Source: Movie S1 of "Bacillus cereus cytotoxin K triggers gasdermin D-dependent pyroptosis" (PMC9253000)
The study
The authors take cytotoxin K (CytK), a pore-forming-family toxin, from a B. cereus strain isolated from a deep-sea cold seep, add the purified recombinant protein to human macrophage-like cells in culture, and test what it does to them and by what mechanism.

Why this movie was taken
It is part of the first, basic description of how cells respond to the toxin. The cells are dTHP-1, that is, the human monocytic line THP-1 differentiated into macrophages with PMA. They are incubated with CytK (500 nM according to the methods and the matching still-image figure) in reduced-serum medium. Single panel, transmitted-light microscopy, with no fluorescent marker or dye described, so only cell shape and texture are seen. No untreated control is shown in this file. The printed clock (hh:mm:ss) runs from 00:00:00 to 02:00:38 over 135 frames, about 54 s apart if evenly spaced. The black scale bar is probably 10 µm, as in the matching figure; the movie legend does not state it.

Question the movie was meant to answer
Does the appearance of the cells change during exposure to CytK, and if so how and when?

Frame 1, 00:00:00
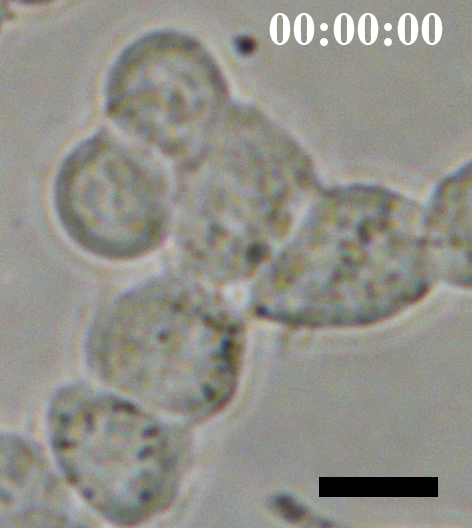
These are macrophage-like cells, THP-1 monocytes that PMA has pushed out of division and into an adherent, phagocytic state. Their plasma membrane keeps potassium in and sodium and calcium out, and ion pumps offset the constant tendency of a protein-rich cytoplasm to draw in water. CytK tests that barrier: it is thought to bind as a monomer, assemble into heptamers and insert a β-barrel pore (PMC7911051). If it does this here, ions should leak, the cells may swell or bleb, and potassium loss could trigger inflammasome signalling, though transmitted light reports only shape and texture.

At clock zero the cells look intact. They sit in a touching cluster, each about 10–15 µm across if the bar is 10 µm, with smooth, continuous outlines and a cytoplasm dense enough to contrast with the medium. Two cells are round and smooth, probably less firmly spread, while their neighbours are broader and flattened against one another. Dark granules, probably lysosomes or lipid droplets, ring a paler, probably nuclear centre in the lowest cell, which already has a granule-free shoulder, and gather along one flank of the cell above it. This is the baseline; with no untreated control, each cell must serve as its own reference.

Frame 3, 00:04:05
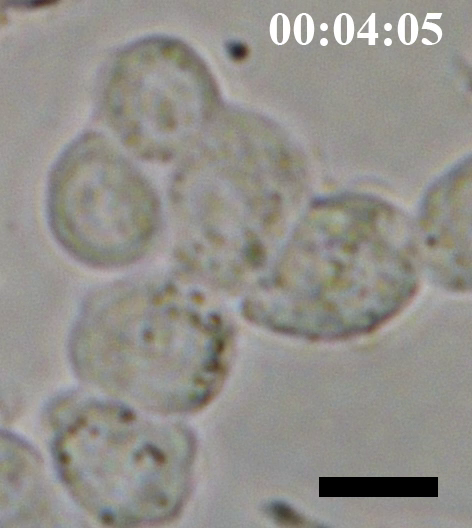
The cells are beginning to push out their margins, while most of their cytoplasm still looks dense and organised. The lowest macrophage changes first: by 00:03:25 a pale, granule-free lobe bulges from the side facing open medium, and the clear shoulder it already had on the opposite side at clock zero stands out more plainly by 00:04:05. The granular cell beside the cluster's centre now shows a faint thin arc beyond its dark edge, and the top cell a pale fringe.

Clear lobes without organelles could be early blebs, where membrane lifts off the actin cortex, perhaps helped by ion and water entry through CytK pores. Ordinary ruffling of a macrophage would look similar, and because one lobe was there at the start, toxin damage is not established. Granules in the lowest cell have regrouped into a short, bent cluster, suggesting that the cytoplasm remains mobile. Softer rims across the field may partly reflect focus, so I would not infer general swelling or loss of cell contents.

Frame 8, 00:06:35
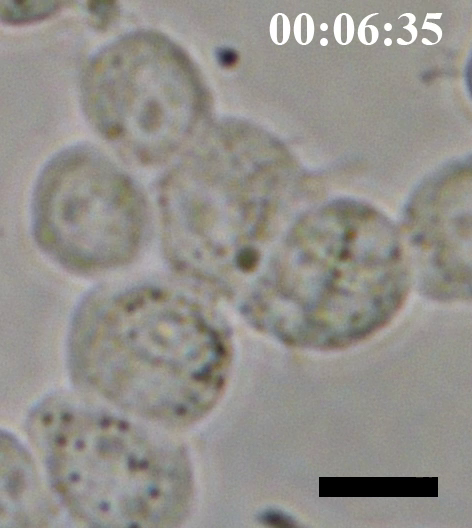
The macrophages are still reshaping rather than breaking down. In the lowest cell, the bent granule cluster comes apart by 00:05:05 and its granules spread as separate dots, some into the shoulder lobe that had been nearly clear. The lobe facing open medium merges into a broader, smoother outline, while the shoulder lobe persists. Both lobes therefore remained continuous with the cell body, which fits ruffling and spreading, or blebs being refilled, and makes lasting membrane detachment less likely. Dispersal could reflect motor transport or loosening of the cytoskeleton; water entry could also separate granules, but one outline cannot give volume.

The granular cell beside the cluster's centre loses its angular, pointed form and rounds up while granules line up across its middle. The arc beyond its edge is gone by 00:04:35, so it was probably a short-lived ruffle. Rounding could mean weakening adhesion or early swelling from CytK pores. The other cells keep continuous margins and textured cytoplasm, so I see no sign of lysis yet.

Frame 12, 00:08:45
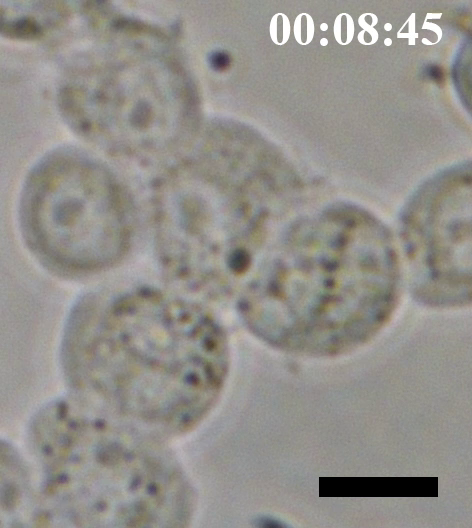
The macrophages are still actively remodelling their edges, with no sign that their membranes have given way. The top cell changes most: its smooth upper margin turns irregular by 00:07:00, then a pale sheet spreads toward the neighbouring cells by 00:07:37, and a broad, darker-edged front remains at 00:08:45. The nucleus with its dark nucleolus stays visible, and the sheet stays continuous with the body. This looks more like actin-driven ruffling or spreading than a round bleb, although CytK-induced calcium entry could also stimulate such motility.

Thin processes from the central cell and its granular neighbour shorten or disappear within about a minute, so the cortex can probably still extend and retract.

The granular neighbour keeps its row of granules and nearly the same outline, which argues against rapid, progressive swelling after its earlier rounding. The smooth round cell also holds its size. If pores are forming, ion pumps and membrane repair may still be compensating.

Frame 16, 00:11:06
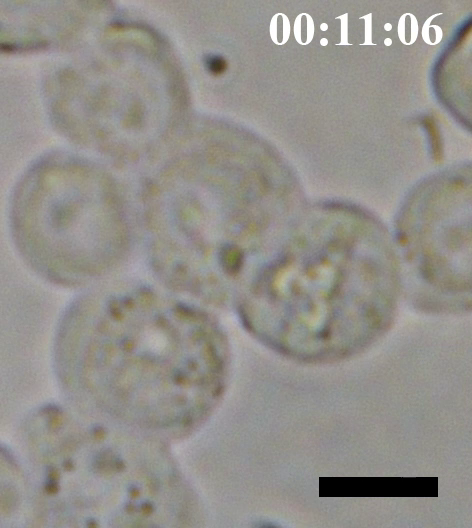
The macrophages are becoming rounder and smoother at their edges, and the granular neighbour is reorganising its interior, with all membranes still appearing continuous. The central cell loses its pointed corner and irregular margin and by 00:11:06 shows a broad, even arc. This fits a fall in protrusive activity and a more uniformly tensioned cortex, or early water entry through CytK pores; the slight widening of this cell and the smooth round one is too small to separate swelling from defocus.

In the granular neighbour, the row of granules breaks up by 00:10:00, and bright, irregular patches gather near its centre from 00:10:36. They could be clustered vesicles or swelling endosomes and lysosomes, but the dark body in the central cell gains a bright centre at the same time, so a focus shift probably contributes. Its outline barely grows, which suggests internal rearrangement without much volume gain. Paler granules elsewhere therefore do not show loss of contents.

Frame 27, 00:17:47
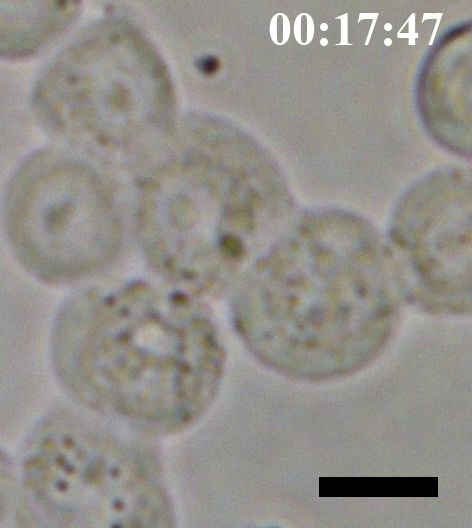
The granular neighbour is the first cell to show a plausible, modest swelling, while its membrane still appears continuous. Its bright central patches break up by 00:13:21 and are nearly gone by 00:13:59, leaving small granules scattered through a paler, more even cytoplasm. Its dark rim fades and its outline becomes rounder, widening by roughly 5–10%, mostly by 00:14:54 and then holding. The dark body in the adjacent cell keeps its appearance, so a focus change alone is unlikely.

Water following ions through CytK pores could dilute the cytoplasm in this way, but flattening would also widen and pale the cell. The patches were short-lived, which weakens the idea of progressively swelling endosomes or lysosomes.

The smooth round cell and the granule-rimmed cell below it hold their size, so any response is uneven. The top cell loses the bright pocket at its margin and becomes more pointed, while granules in the central cell gather beside its nucleus, showing that shape and contents remain mobile.

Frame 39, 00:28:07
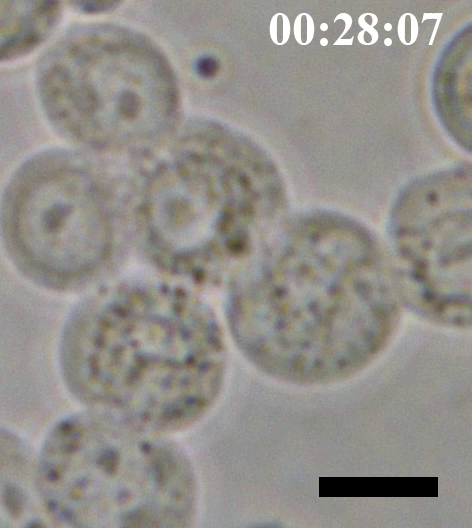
Rounding now spreads to the top and lowest macrophages, while their outlines stay continuous. The top cell withdraws its pointed apex and becomes an even oval mainly after 00:21:45, without a clear gain in projected area. The lowest cell keeps a straight flank until about 00:21:45, then curves outward into a dome by 00:28:07. The shared shape change suggests that these cells are losing adhesion or that the cortex is pulling in their spread margins. CytK-driven ion and water entry could also round them by increasing height, which a single outline cannot measure.

The granular neighbour stays close to its earlier size, so its modest widening has plateaued rather than progressing steadily toward rupture. The granule-rimmed cell retains its bright central area through 00:25:19, then appears filled with dark granules at 00:28:07; granules sharpen in all cells at once, so refocusing probably explains much of this. Distinct nuclei and retained granules give no sign of lysis, but do not exclude small pores.

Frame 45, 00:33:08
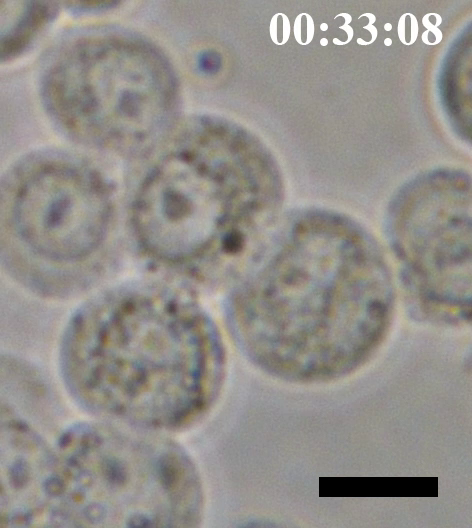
The first macrophages now begin to balloon. Beside the lowest macrophage, a neighbour at the edge of view pushes out a broad, pale, granule-free dome, just emerging at 00:32:03 and large by 00:33:08, while its former dense margin stays behind as an inner arc around the nucleus. The cytoplasm is thus filling with fluid and spreading away from the nucleus, more like whole-cell swelling than a local ruffle or bleb. CytK-driven ion and water entry could supply the pressure, though a broad spreading lamella remains possible.

Between the same two times, the smooth round cell goes the same way: its dark rim gives way to a wider, paler cytoplasm that extends outward around a sharply outlined nucleus. Dilution by water entry would fit this; flattening or refocusing could contribute. After half an hour of stability, this suggests a delayed response that differs between cells.

The granule-rimmed cell and granular neighbour barely change size. Granules in the lowest cell turn ring-like at 00:29:59, when texture shifts across all cells, so focus rather than vacuolation probably explains it. No cell visibly loses its contents.

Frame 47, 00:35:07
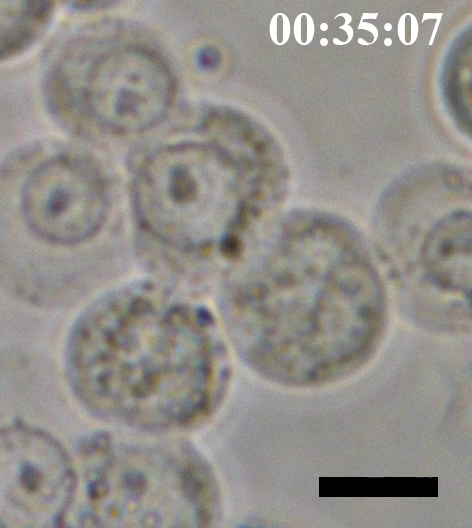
The response is spreading from cell to cell, and swelling with dilution of the cytoplasm is now the best reading. The macrophage beyond the granular neighbour changes fastest: its grainy cytoplasm becomes a broad, nearly clear zone by 00:35:07, its outline widens, and a sharply bounded nucleus stands out. The smooth round cell continues the same way, its cytoplasm paling and extending on one side of the nucleus. The neighbour of the lowest macrophage does too: from 00:34:13 its nucleus is a sharp ring with a dark nucleolus, inside cytoplasm so clear that its outer margin is hard to trace. Water following ions through CytK pores would explain all three; loss of soluble protein through a failing membrane could also lower contrast.

The top cell's nucleus becomes distinct too, while the central cell's clear nuclear region widens by about a fifth around its nucleolus, possibly nuclear swelling or simply a border no longer hidden by granules. A nearby free particle keeps its appearance, so refocusing alone is unlikely. The granule-rimmed cell and granular neighbour remain dense and near their earlier size, so responses are still staggered.

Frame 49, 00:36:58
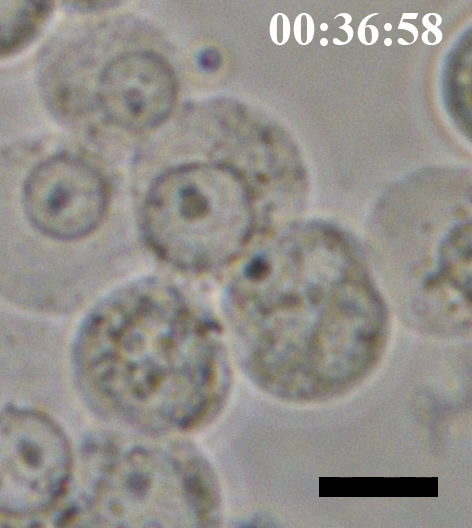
The central macrophage now joins the swelling response. Over two frames its upper flank bulges steadily toward open medium, widening the cell by roughly a tenth, while the crowded granular cytoplasm there thins into a pale zone with scattered granules. Its nucleus is displaced to the opposite side, sharply outlined but hardly larger, so the earlier possible nuclear swelling does not continue. Water following ions through CytK pores would inflate the cytoplasm this way, probably with a weakened cortex and cytoskeleton no longer centring the nucleus.

The top cell pales and expands likewise, yet its nucleus looks about a tenth narrower, perhaps from early condensation or a different focal level. In the macrophage beyond the granular neighbour, granules collect around the nucleus and leave the outer cytoplasm nearly empty.

The granular neighbour shifts about 1 µm away at similar size, probably pushed by the expanding central cell. It and the granule-rimmed cell remain dense. Outlines persist, but small leaks cannot be excluded.

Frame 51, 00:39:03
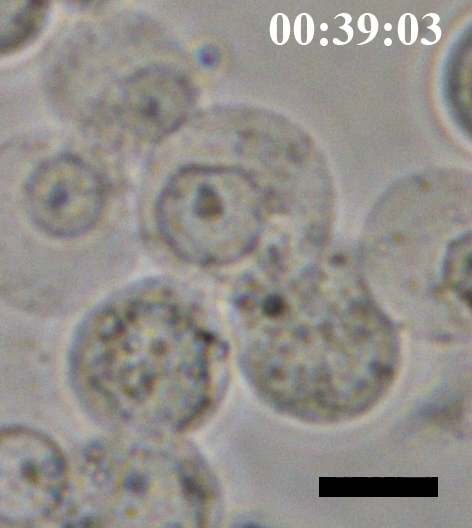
The granular neighbour, which had held its size and density, begins to give way on one side. By 00:37:54 its dark rim facing the central macrophage has faded and the cytoplasm there has loosened into separate granules; by 00:39:03 that border is hard to trace and granules lie in the gap between the two cells. Its opposite flank still has a dense texture and dark rim. This suggests that CytK pore flux is starting to outrun ion pumping and repair, with local cortex failure; overlap with the swelling central cell could also hide the edge.

The central cell widens by a further 5–10% into a smooth dome with thinned granules, while its nucleus flattens along one side and narrows by about 6%, perhaps from weakened cytoskeletal support or loss of nuclear water and protein. The top cell has ballooned; its nucleus moves about 2 µm toward the central cell, fades and also narrows. The neighbour moves about 2 µm away and is indented where the clear, swollen macrophage beyond it presses in. The granule-rimmed cell remains dense, so resistance still differs between cells.

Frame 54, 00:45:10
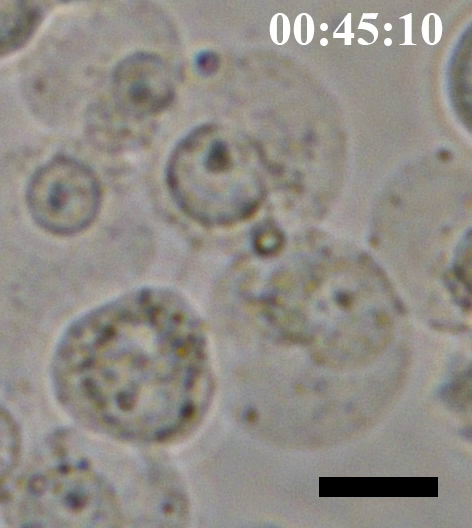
Two more macrophages balloon: the granular neighbour and the lowest cell. The granular neighbour's dark rim and packed texture fade by 00:40:00; by 00:41:03 its nucleus shows and a clear zone fills its outer side, and by 00:45:10 the cell is nearly a fifth wider, its granules drawn beside the nucleus within a thin, smooth outline. The lowest cell keeps a dense crescent of cytoplasm at 00:41:03 but by 00:45:10 has a clear zone facing open medium and a nucleus displaced to the opposite side; the gap between frames hides the moment. Fading within a minute suggests that CytK-driven water entry overwhelmed compensation, and perhaps that soluble protein escaped. Small breaches would not show.

The central cell's dome expands by about 2 µm. Its nucleus becomes round again but is about a tenth narrower than at 00:36:58, and the nuclei of the top and smooth round cells shrink as well. Nuclei that shrink while their cells stay swollen suggest condensation or loss of soluble protein, as reported when macrophages lose membrane integrity in pyroptosis (PMC6294780).

The granule-rimmed cell stays dense and about the same size, so it still resists.

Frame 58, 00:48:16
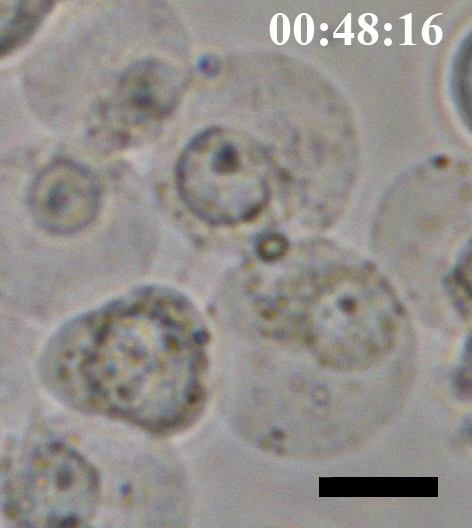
The granule-rimmed macrophage, the last dense cell in the cluster, now deforms, although it is not yet swelling. From about 00:46:36 it draws out a blunt, granule-poor lobe on the side away from the granular neighbour, its flanks straighten or pinch inward, and by 00:48:16 it is pear-shaped. The lobe adds only about 1 µm of length while the body narrows, and the cytoplasm keeps its contrast, so this is mainly redistribution. Local cortical weakening with contraction elsewhere could push cytosol out this way, perhaps as CytK begins to act; active protrusion or squeezing by swollen neighbours is also possible.

In the granular neighbour, dark granules drift several micrometres along the inside of the clear zone, which suggests a watery interior with little cytoskeletal mesh. They stay inside a smooth outline that enlarges by only about 1 µm, so the membrane still holds organelles, though it may leak ions and protein. The central cell's expansion has levelled off, while its nucleus narrows by a further 4%, continuing the slow shrinkage.

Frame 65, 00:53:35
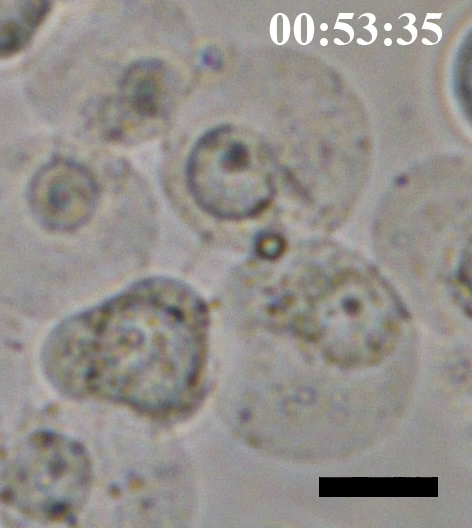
Swelling has nearly stopped in the affected macrophages, while the granule-rimmed cell holds its new shape without ballooning. The granular neighbour keeps its outline, and the central cell shifts about 1 µm toward open medium with little change in width, so this is movement rather than growth. Leakage of larger solutes through damaged membrane could be removing the osmotic drive, or the membrane may have little slack left.

Loose granules still move along the inside of the granular neighbour's margin, and more appear in the lowest cell's clear zone, consistent with a fluid, poorly structured cytoplasm. The central nucleus narrows by another 5%; because it has shrunk frame after frame since about 00:37 while its border stays sharp, gradual shrinkage is more likely than a focus effect. A dark streak sharpens beside it, possibly a membrane fold or cytoskeletal remnant.

The granule-rimmed cell's lobe does not lengthen, but its waist becomes more concave and granules occupy its base. Five minutes is long for an ordinary bleb, which favours a sustained redistribution of cytoplasm, perhaps under contraction. Its retained density shows no clear lysis.

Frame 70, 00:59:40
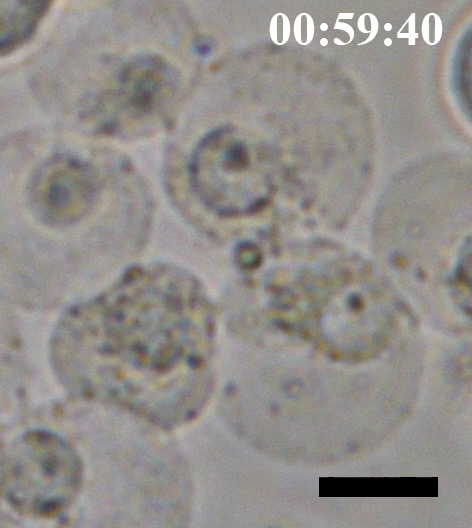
The granule-rimmed macrophage, the last dense cell within the cluster, now fails. By 00:55:29 its lobe shortens by about 1 µm and fills with granules. By 00:56:38 a second lobe protrudes at the opposite lower corner, and by 00:57:55 the cytoplasm bulges on three sides around a sharply outlined round body, probably the nucleus. This cortex still deforms actively, or yields at successive weak points.

The decisive change comes last: by 00:59:40 the dark rim fades, the lobes turn pale and the cell is nearly 2 µm taller at similar width. Granules crowd its centre and hide the nuclear outline. CytK-driven water entry, possibly with protein loss, would explain this; a slight focus shift contributes, but the neighbours change far less.

The already swollen cells barely enlarge, supporting a plateau, while the central nucleus narrows by a further 5%. The central cell's dark streak breaks into granules, so a membrane fold is less likely.

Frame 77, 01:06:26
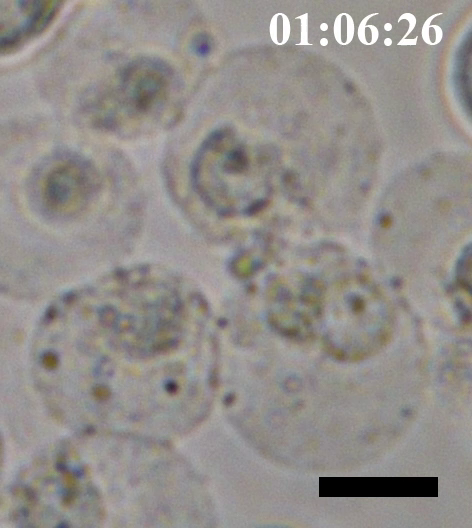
The granule-rimmed macrophage completes its collapse into the same swollen state as its neighbours, mostly within two minutes. By 01:01:23 its lobes have merged into one smooth, rounded outline, about 8% wider, and its crowded granules have withdrawn to one side in a rounded mass that probably contains the nucleus. Widening then slows, reaching roughly 12–15%. Water following ions through CytK pores, with loss of cortical tension, would inflate the cell like this. Granules scattered through the clear cytoplasm change position between frames, suggesting Brownian drift in diluted cytosol with little cytoskeletal mesh. They stay inside the outline, so the membrane still retains organelles.

The lowest macrophage shifts 2–3 µm away, nucleus included, and their shared border flattens, probably because the expanding cell pushes it.

The central cell and granular neighbour hardly grow, extending the plateau. Every cell of the cluster has now swollen, yet two cells at the field's edges keep dark rims, so the response is not universal.

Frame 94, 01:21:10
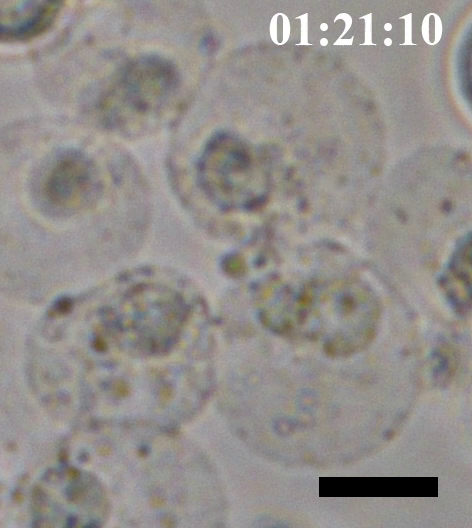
The swollen macrophages have settled into a lasting end state in which the membrane shell stays the same size while the nuclei go on shrinking. The central cell's outline hardly changes over 15 minutes, yet its nucleus narrows by about another 10%, to roughly two thirds of its width when the cell first swelled, and its border becomes more compact. The granular neighbour's nucleus also looks smaller, and its nucleolus loses much of its contrast. Chromatin condensation, or loss of soluble nuclear protein through the leaky cell, could explain this; in pyroptotic macrophages the nucleus rounds and condenses as the plasma membrane fails (PMC6294780). Rotation or focus could account for part of it.

The granule-rimmed cell barely widens further. Its granular mass becomes a better-defined round body, probably the nucleus with organelles collapsed onto it, while loose granules change place between frames. Ring-like vesicles also wander through the granular neighbour's clear zone, so its cytoplasm remains fluid but enclosed. This fits equalised osmotic pressure across a permeable membrane; pyroptotic corpses likewise lose soluble protein but keep their organelles (PMC10611922). The two edge-of-field cells keep their dark rims, so sensitivity still varies.

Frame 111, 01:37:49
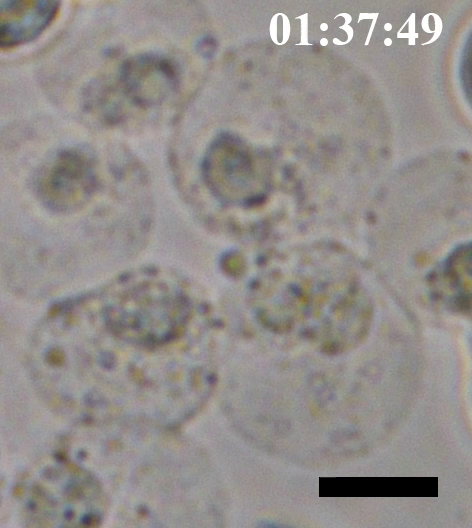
The swollen macrophages stay inflated but enclosed, and the slow change is now in their nuclei. Over more than 16 minutes the outlines of the central cell, granular neighbour and granule-rimmed cell barely grow, so water entry and outflow appear balanced across leaky membranes.

In the granular neighbour, the nucleolus goes on fading, from a distinct dark spot to a faint patch in a mottled interior by about 01:31:08, and it stays that way; the nucleus narrows only slightly. Nucleolar disassembly or chromatin reorganisation in a dying nucleus would fit. The fade is gradual and the cell's outer margin stays as crisp as before, so a focus shift is not the whole explanation. The central cell's nucleus becomes more evenly dark with little further narrowing, so the earlier shrinkage has slowed.

The granule-rimmed cell's nuclear mass keeps its rounded form. Loose granules still wander around it within the margin, so its membrane retains organelles. The edge-of-field cells keep dark rims and probably still resist.

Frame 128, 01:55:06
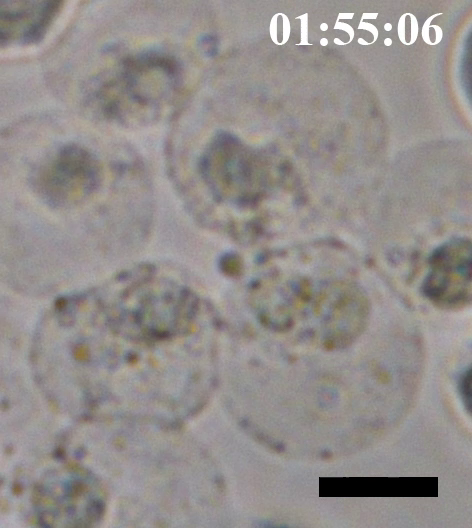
The swollen macrophages stay enclosed in their plateau, while the dark cells at the edge of view remain intact and motile. The cell beside the top macrophage keeps its dense cytoplasm and bright halo throughout and changes outline repeatedly, angular at 01:44:04, rounded at 01:46:40 and angular again by 01:49:40. A further dark, haloed cell edges into view outside the granular neighbour by 01:51:28. Cells that still move and exclude water nearly two hours into exposure have probably bound less CytK, repaired its pores, or arrived with their ion pumps keeping pace.

In the macrophage beyond the granular neighbour, the nucleus shifts 1–1.5 µm inward by 01:44:04, then stays, dense and clumped; the chromatin is probably condensed, but an outside push or contraction could equally explain the move. The granule-rimmed cell's nuclear mass draws into a smaller round core with a granular tail. The central cell's nuclear border blurs gradually, but other nuclei soften too, so focus drift prevents calling this nuclear breakdown. Loose granules still wander inside steady outlines, so membranes continue to hold organelles.

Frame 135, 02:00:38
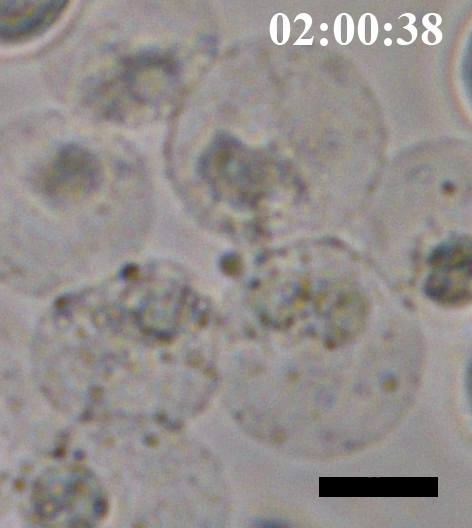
The swollen macrophages end the two hours as enclosed, fluid-filled shells. The outlines of the central cell, granular neighbour and granule-rimmed cell hold steady, and their nuclei show no change beyond focus. Granules jump several micrometres between frames in the granule-rimmed cell, and one dark granule wanders through the clear zone of the macrophage beyond the granular neighbour. This fits Brownian drift in cytosol with little mesh, inside membrane that still retains organelles. A dark granule settles at the granule-rimmed cell's upper margin by 01:58:02 and stays, probably trapped against membrane or remaining cortex.

The edge-of-field cells remain the exception. The one beside the top macrophage rounds up again by 02:00:24, still dark and haloed, and the dark cell outside the granular neighbour draws back out of view. Both still change shape as living macrophages do, so at least these cells have resisted for two hours.

Overall, exposed cells pass from shape changes to staggered swelling, mostly from 32 minutes, then a stable ballooned state. Pore-driven lysis fits, but without a control or permeability dye the movie cannot prove it.

